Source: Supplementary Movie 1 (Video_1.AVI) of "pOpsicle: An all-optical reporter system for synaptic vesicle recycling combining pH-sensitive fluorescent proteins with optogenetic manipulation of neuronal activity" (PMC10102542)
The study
The authors build a light-only assay for synaptic vesicle fusion and recycling in intact C. elegans, pairing a light-gated channel that depolarises neurons with a pH-sensitive fluorescent protein inside synaptic vesicles.

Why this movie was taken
It is a representative recording of the assay in one animal. Cholinergic neurons express the red-light-activated channel ChrimsonSA and SNG-1::pHluorin, which is dim at acidic vesicle pH and brighter at neutral pH. The animal was given all-trans retinal (ATR), the channel's chromophore, and immobilised with levamisole. The single panel shows the dorsal nerve cord, running horizontally; puncta along it are en passant synaptic terminals. Colours are the ImageJ Smart look-up table (intensity, not separate markers). 100x objective, 5 frames per second, about 90 s; clock in min:s. A continuous 590 nm light pulse (40 µW/mm2) is given from 10 to 20 s, marked by a red dot. Scale bar 5 µm.

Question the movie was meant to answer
Does pHluorin fluorescence in the nerve cord change during and after the light pulse, and if so where and over what time?

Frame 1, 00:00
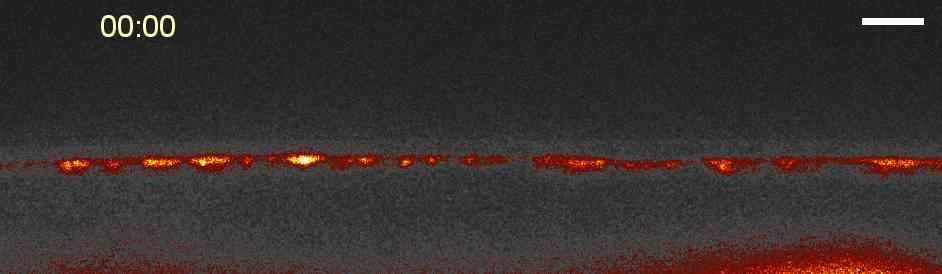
The dorsal nerve cord here is a bundle of motor axons whose cholinergic members send commissures up from ventral cell bodies and release acetylcholine onto body-wall muscle from en passant swellings. In these terminals, proton pumps acidify synaptic vesicles, which quenches the pHluorin on the vesicle protein SNG-1 (synaptogyrin). When a vesicle fuses, its lumen opens to the neutral extracellular space and pHluorin brightens; endocytosis and re-acidification then dim it again. Fluorescence therefore reports the balance between exocytosis and recycling. Red light will open ChrimsonSA, loaded with ATR, depolarise the axons and admit calcium through voltage-gated channels, which should tip that balance toward fusion. Levamisole holds the muscles contracted, so the cord stays still.

The terminals are now at rest, ten seconds before the pulse. SNG-1::pHluorin already marks a row of unequal puncta joined by fainter axon, so some reporter is unquenched at baseline. It probably sits in the plasma membrane, left there by spontaneous or earlier fusion, with a smaller share from incompletely quenched vesicles. Brighter puncta may hold more vesicles, more surface reporter or several overlapping terminals; one frame cannot separate these. The diffuse glow deeper in the body is probably gut autofluorescence.

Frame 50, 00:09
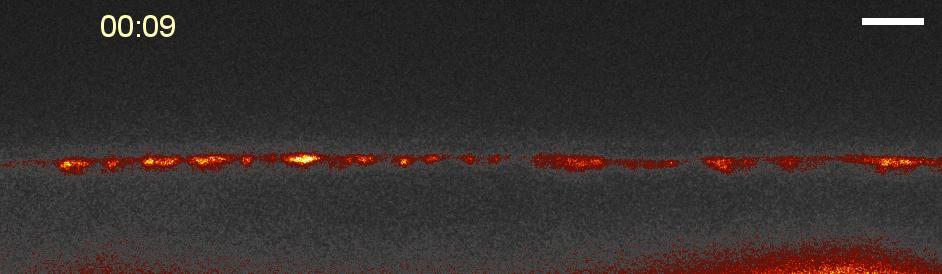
The terminals stay close to a steady state through the seconds before the pulse, with spontaneous fusion and retrieval probably near balance. The same puncta keep their places and their order of brightness, and none brightens lastingly. A steady signal does not mean the vesicles are idle: individual fusions could be offset by endocytosis and re-acidification, and would be too small to pick out here.

SNG-1::pHluorin along the cord is nearly level for about eight seconds, so bleaching is slow here. In the last second and a half it dips slightly, but the gut glow and the empty field outside the cord dip at the same time. That points to a small change in illumination or focus rather than to net retrieval at the terminals.

The blue light that excites pHluorin could in principle also open some ChrimsonSA, although this variant was engineered for reduced blue sensitivity (PMC6158191). The lack of any rise argues against growing activation by the imaging light, but a weak constant drive would already be part of the baseline. A sustained increase during the red pulse would therefore stand out.

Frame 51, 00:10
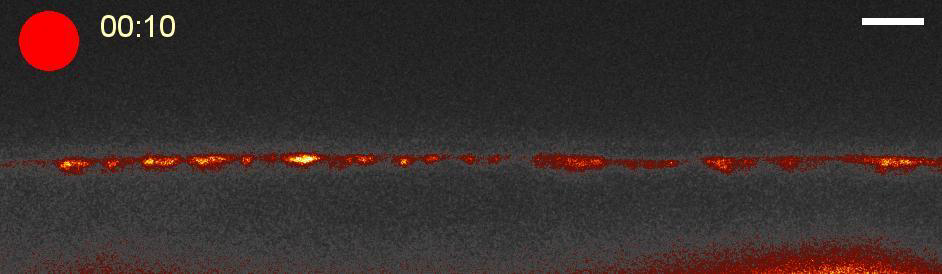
The red-light pulse has just begun, but this moment says nothing yet about how the terminals respond. The cord image repeats the last one before the pulse down to its grain, so the unchanged SNG-1::pHluorin is a repeated picture and not evidence that the neurons are silent or that fusion is slow to start. For the same reason it cannot test whether 590 nm light leaks into the pHluorin signal.

In other preparations, Chrimson-type channels open within milliseconds, and calcium-triggered fusion follows within milliseconds of calcium entry. ChrimsonSA is therefore probably already beginning to depolarise these axons. Each fusion, however, unquenches only the few reporter molecules on one vesicle, against a pool that is already bright, so a visible rise should need many fusions to accumulate faster than endocytosis and re-acidification remove them. If exocytosis is the source, the signal should climb gradually at the puncta over the next frames; leaked light would instead appear as an instant step everywhere.

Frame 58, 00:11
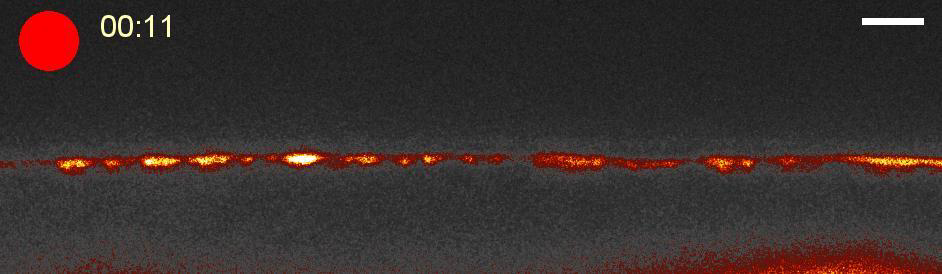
Vesicle fusion now appears to be outpacing retrieval: SNG-1::pHluorin starts to rise at many terminals about half a second into the red light, and the gain is plain by 11 s. The terminals brighten progressively rather than in one step, as expected if many fusions add reporter to the surface faster than endocytosis and re-acidification remove it. Calcium entry through channels opened by ChrimsonSA depolarisation is the probable trigger, though calcium is not imaged here.

The gain is uneven. The brightest punctum and several neighbours intensify, and the terminal at one end of the cord brightens into a longer streak along its upper strand while its lower bulge changes less. The broad mid-cord patch rises just as promptly but by a smaller amount, and the terminal next to it has barely begun. Strongly responding terminals may have more releasable vesicles or reporter, or better depolarisation.

The first fresh image of the pulse shows no jump, and the deeper gut glow does not rise, arguing against light leak or a general gain in brightness. A small contraction-driven focus shift could still contribute, especially to the streak.

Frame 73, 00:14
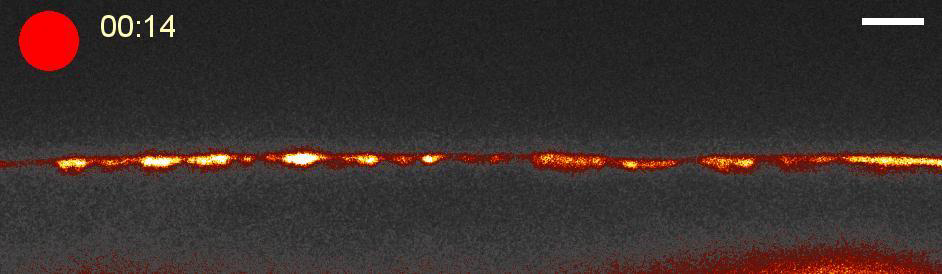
The terminals keep adding vesicle membrane to their surface faster than they retrieve and re-acidify it: SNG-1::pHluorin climbs over these three seconds without a clear plateau. Sustained ChrimsonSA depolarisation is probably keeping calcium entry going, so docked vesicles fuse and others are recruited behind them.

Sites differ in both size and speed of response. A terminal beside the broad mid-cord patch, which barely stood out from the axon and trails the others by about a second, becomes a distinct bright punctum; its lag may reflect fewer primed vesicles or weaker depolarisation. The patch itself brightens further in several spots and has already made most of the gain it will have reached by this point in the pulse. Two small puncta on the far side of the brightest terminal, inconspicuous at rest, now rank among the bright ones, while a few others between them and the patch gain little.

Some axon between puncta brightens too, perhaps because surface SNG-1 diffuses out of the release sites, although blur from brighter terminals could contribute. The brightest punctum is at the top of the display range, so its apparent widening need not mean swelling. The gut glow does not rise in parallel, again favouring a synaptic response.

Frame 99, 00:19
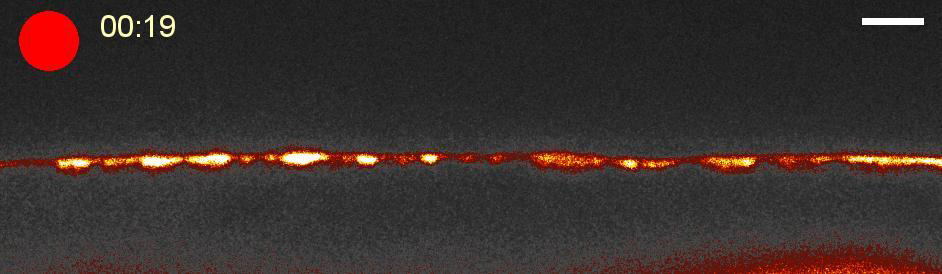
The terminals still expose more vesicle reporter than they retrieve, but late in the pulse the net gain is slowing and becoming uneven. Toward one end of the cord, the terminals beside the brightest punctum keep gaining SNG-1::pHluorin, mostly by about 17 s. The nearest neighbour goes from a grainy patch to a nearly solid bright terminal, and the thin axon stretch further along brightens slightly. The broad mid-cord patch and the streak at the opposite end gain little more, and the small puncta beside that patch remain weak.

Fusion has not necessarily stopped where the signal levels off. Endocytosis and re-acidification may be catching up, or the supply of releasable vesicles may be running down under sustained depolarisation. ChrimsonSA current or calcium entry could also be declining, and bleaching would pull the signal down. The brightest terminals have reached the top of the display, so further exocytosis there could be hidden.

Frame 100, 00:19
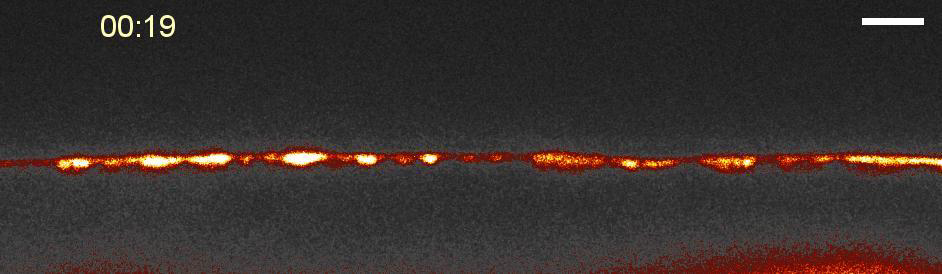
The red pulse has just ended, and the terminals still hold almost all the SNG-1::pHluorin they exposed during it. The same puncta stay bright in the same order, and the small differences in grain at the end terminal and the patches further along are no larger than flicker.

Turning off the light should remove the drive quickly: in other preparations, Chrimson-type channels close within a fraction of a second, so the axons are probably repolarising and evoked fusion is falling. Reporter already at the surface stays unquenched until endocytosis retrieves it and proton pumps re-acidify the new vesicle, which generally takes seconds. The terminals therefore probably retain a surface pool that outlasts the stimulus.

The absence of a sudden drop is further evidence against 590 nm light leaking into the signal. From here, a decline at the puncta would mainly report recycling, though bleaching would also contribute.

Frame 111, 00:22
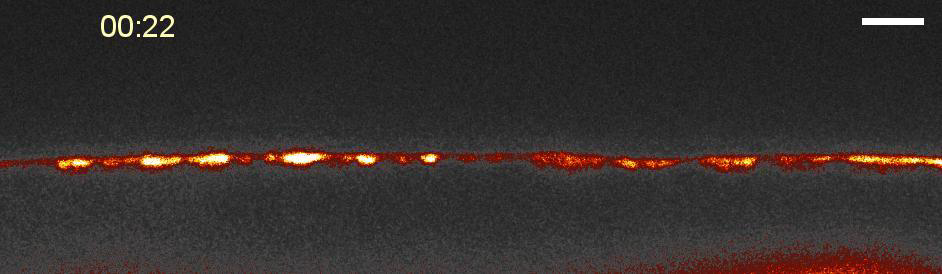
Retrieval and re-acidification now appear to be overtaking fusion: within about a second of the pulse ending, many terminals begin to lose unquenched SNG-1::pHluorin. The fall is gradual, as expected if ChrimsonSA closure has cut evoked fusion while endocytosis and proton pumping continue on the exposed pool.

The loss is uneven. The broad mid-cord patch loses about half of its modest evoked gain and most of its bright spots, and its neighbour also dims. Toward the opposite end, the terminals beyond the brightest punctum keep bright cores that shrink, and the axon between them fades. The brightest punctum's saturated core contracts by about a quarter, and the two small puncta beside it, which had responded strongly, lose a smaller share of their gain. The patch may recycle faster, or may simply have had less surface reporter to clear.

The gut glow and the empty field also dim over these two seconds, by a similar step to the one just before the pulse, so part of the early fall is a change in illumination or focus. The responding terminals lose roughly twice as much as the gut, which that change alone does not explain.

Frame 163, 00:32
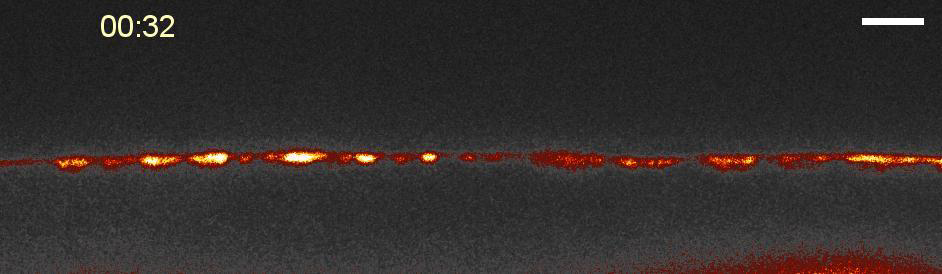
The terminals keep clearing SNG-1::pHluorin, as retrieval and re-acidification probably outpace the remaining spontaneous fusion. The decline over these ten seconds is gradual and much slower than the rise at pulse onset, so recovery takes many seconds. Reported re-acidification times range from about 4-5 s to 9-23 s in hippocampal terminals (PMC4117485), so endocytosis or acidification could set this pace, and the signal cannot separate them.

The loss now reaches nearly every site but not to the same depth. The mid-cord patch and the outermost terminal are already back near their resting levels. The brightest punctum's saturated core contracts, and the terminals beside it and the end streak dim, yet they remain well above rest. So do the two small puncta beside the brightest one: they were inconspicuous before the pulse, so their persisting brightness is evoked reporter still unquenched, not a large standing pool.

Within the end streak, a brighter stretch seems to shift toward mid-cord at roughly half a micrometre per second, possibly vesicle membrane carried along the axon. The gut glow fades too, so bleaching probably makes the apparent recovery somewhat faster than true recycling.

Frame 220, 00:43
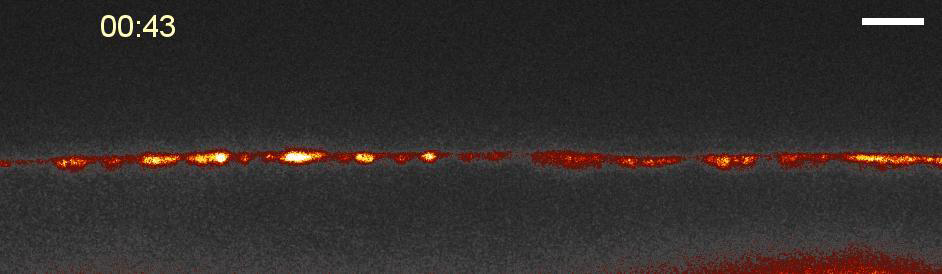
The terminals are now in a slower phase of recovery: unquenched SNG-1::pHluorin still falls, but more gently than in the first seconds after the pulse. The two terminals next to the brightest punctum lose some of their bright cores, and the brightest punctum's saturated core contracts further. The two small puncta on its other side also dim.

The mid-cord patch barely changes, so its extra surface reporter was probably mostly cleared by about 32 s. Several strong responders are still a quarter to two-fifths brighter on the display scale than before the pulse, including the brightest punctum, one of its larger neighbours and both small puncta. They have therefore not yet cleared the reporter they exposed, perhaps because they added more vesicle membrane and endocytosis must work through it. In worm sensory neurons, retrieval of another pHluorin-tagged vesicle protein had time constants of about 8 and 18 s (PMC5705214), so a tail this long is plausible.

The gut glow hardly weakens over this interval. Bleaching contributes to the shallow decline, but the responders fall more than the patch does, which points to continued recycling.

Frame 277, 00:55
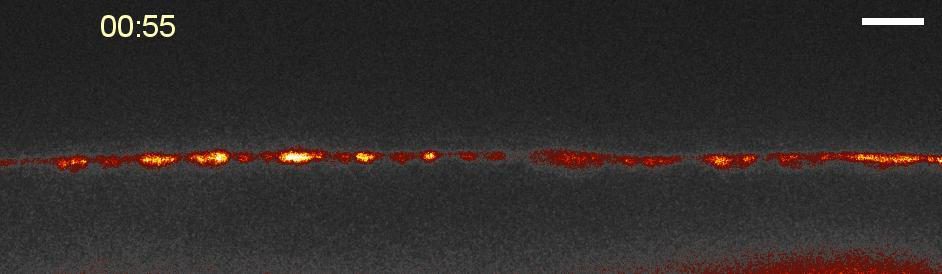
The terminals are still recovering, and two kinds of change now separate. The strongly stimulated sites keep losing unquenched SNG-1::pHluorin: the brightest punctum's saturated core shrinks by about two-thirds, and its larger neighbour and the small puncta on its other side dim clearly. Several remain above their resting brightness, so retrieval and re-acidification of evoked reporter are probably unfinished. The mid-cord patch and other weakly responding sites fall less, by about as much as the gut glow, as bleaching or a small illumination change would produce.

Axonal transport also becomes visible. From about 48 s a bright packet moves out of the end streak toward mid-cord, covering roughly 3 µm in about 4 s, or 0.7 µm/s, while neighbouring puncta stay put. The streak looks patchier as it leaves. This speed lies within the 0.5-1.5 µm/s typical of kinesin motors (PMC4199485), so the packet is probably a cluster of vesicles or an endosome carrying SNG-1. Because it shines, part of its reporter is not fully quenched; it may be newly retrieved membrane or an immature precursor, and this movie cannot tell which.

The other puncta keep their positions, and no renewed burst of release is evident.

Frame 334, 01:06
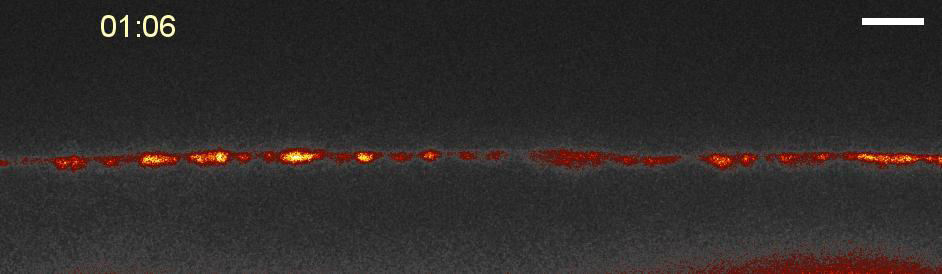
The terminals go on clearing evoked reporter slowly, with no new burst of release. SNG-1::pHluorin falls most where the pulse had raised it most: the brightest punctum loses nearly all of its saturated core, one of its larger neighbours dims, and the small punctum that had remained bright farther along on the other side drops back to about its resting level. The mid-cord patch and other weak responders drift down only a little, about as far as bleaching would take them. This contrast suggests that retrieval and re-acidification are still at work 35 to 45 seconds after the light went off.

Recovery is therefore late but not clearly complete. A few sites remain level with or slightly above their pre-pulse brightness even though the gut glow and weakly responding puncta have fallen well below theirs, so some evoked surface reporter probably persists there.

The packet that left the end streak continues toward mid-cord more slowly, about 0.3 µm/s on average with pauses, and by about 59 s it reaches a small punctum that brightens. It may have been captured there, or may simply have stopped or faded within that terminal's signal.

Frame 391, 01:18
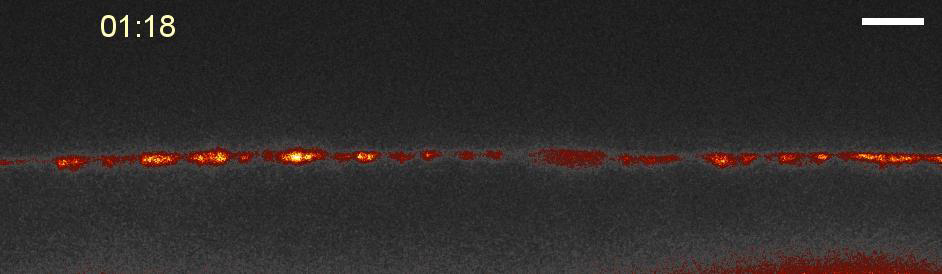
The terminals are now close to rest about a minute after the pulse, with no sign of renewed net release. SNG-1::pHluorin changes little over these twelve seconds: the mid-cord patch and most sites drift down by a few percent, and the gut glow hardly changes. The brightest punctum and the small puncta on its patch-facing side still dim a little more than that, so a last part of the evoked pool may be clearing there, while bleaching is the likeliest cause of the general drift.

The signal that persists in the larger terminals probably belongs mostly to the standing unquenched pool seen before stimulation. A stranded remnant of evoked surface reporter cannot be excluded: one strong responder is still slightly above its pre-pulse brightness, whereas weakly responding puncta have lost up to a third of theirs. Bleaching has lowered the baseline and makes full recovery hard to judge. A flat signal is also compatible with continued spontaneous vesicle cycling, provided fusion and retrieval match.

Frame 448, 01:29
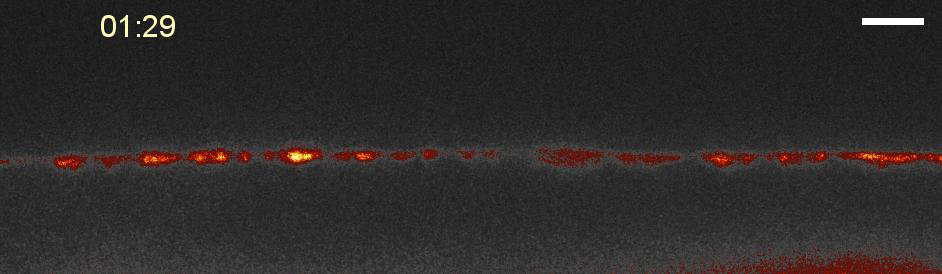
The terminals end the recording near rest, about seventy seconds after the pulse, with no renewed net release. SNG-1::pHluorin keeps drifting down: the two larger terminals beside the brightest punctum lose a little of their bright cores, the mid-cord patch becomes slightly sparser, continuing a slow decline, and the small puncta next to it sink further toward background. The brightest punctum now has almost no saturated core and loses only a little.

Dim and bright sites decline together, the gut glow shrinks too, and the empty field also dims. Bleaching of unquenched reporter, with a small change in illumination or focus, is therefore the likeliest cause. The patch had returned to its resting level long before, so its late thinning is hard to attribute to recycling.

Over the whole movie, the terminals began to gain unquenched reporter about half a second into the red light and lost most of that gain over tens of seconds afterwards, the mid-cord patch within about twelve seconds and several strong responders over forty seconds or more. This supports evoked fusion followed by slower retrieval and re-acidification, but bleaching leaves the completeness of recovery uncertain.

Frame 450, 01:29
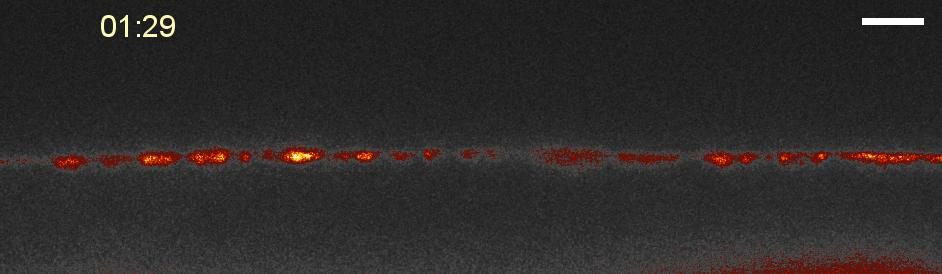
The terminals do not visibly change over these last few frames, a fraction of a second at rest and about seventy seconds after the pulse. SNG-1::pHluorin keeps the same distribution along the cord. The brightest punctum, the terminals beside it, the small puncta and the mid-cord patch shift only in grain, with no lasting gain or loss. That is expected: net retrieval and re-acidification, like bleaching, were already altering the signal only over many seconds. Single spontaneous fusions would probably be lost in this flicker, so the terminals may still be cycling vesicles at a low, balanced rate. The slow decline judged across longer intervals still stands, as does the uncertainty about complete recovery.

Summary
Cholinergic motor axons store acetylcholine in acidified vesicles. Fusion exposes SNG-1::pHluorin to neutral pH and brightens it, while endocytosis and re-acidification dim it, so the signal reports the balance between them. Before the pulse the terminals were near steady state, with a standing unquenched pool. About half a second into the red light, many terminals began to gain signal, probably because ChrimsonSA depolarisation let calcium in and fusion outran retrieval. The gain continued at 14 s, when a slower terminal and some axon between puncta had joined, and was slowing by 19 s. It persisted when the light ended, then began to fall within about a second. Recovery was uneven: the broad mid-cord patch was back near rest by 32 s, whereas several strong responders were still well above rest at 43 s and kept clearing until about 66 s or later. After that mostly a slow drift remained, probably mainly bleaching. From about 48 to 59 s a bright packet travelled along the axon out of the end streak. The terminals kept their positions. Voltage and calcium were not imaged.

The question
Yes: SNG-1::pHluorin fluorescence rises in the nerve cord during the pulse and falls afterwards. Comparing 9 s with 14 s shows the rise, strong at many terminals, weaker in some axon between them and nearly absent at a few small puncta; the 11 s frame catches it early. The 22 s frame shows terminals still bright but declining, and 66 s shows most of the gain gone. The movie answers where and roughly when clearly, but the mechanism and completeness of recovery only partly. Saturation hides the peak in the brightest terminals. The whole field also dims and recovers slightly about every ten seconds, and one such dip overlaps the start of the fall. All the main terminals end dimmer than they began, most likely from bleaching, but strong responders end closer to their starting level than most weak ones, so some evoked reporter may remain. This one animal provides no control without ATR.

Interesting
First, the broad mid-cord patch responded promptly but modestly and lost its gain early, while strong responders took tens of seconds longer. It may have faster retrieval, or less surface reporter to clear. I am moderately sure of the timing, not the cause; unsaturated measurements per terminal, with a calcium sensor and an active-zone marker, could separate these.

Second, axon between some terminals brightened during the pulse and faded later. Surface SNG-1 may spread out of release sites before retrieval, although blur or fusion along the axon could look similar. My confidence is low; photobleaching one inter-terminal stretch during stimulation and watching recovery from its edges would test it.

Third, the packet moved at about 0.7 µm/s at first, then more slowly with pauses, until it reached a small punctum. The speed suits motor-driven transport, and its brightness means that some of its reporter was unquenched. It could be recently retrieved membrane or a vesicle precursor, and its link to the stimulus is unknown. I am fairly sure of the movement but not of its identity; imaging unstimulated animals and adding an endosome or precursor marker would help.

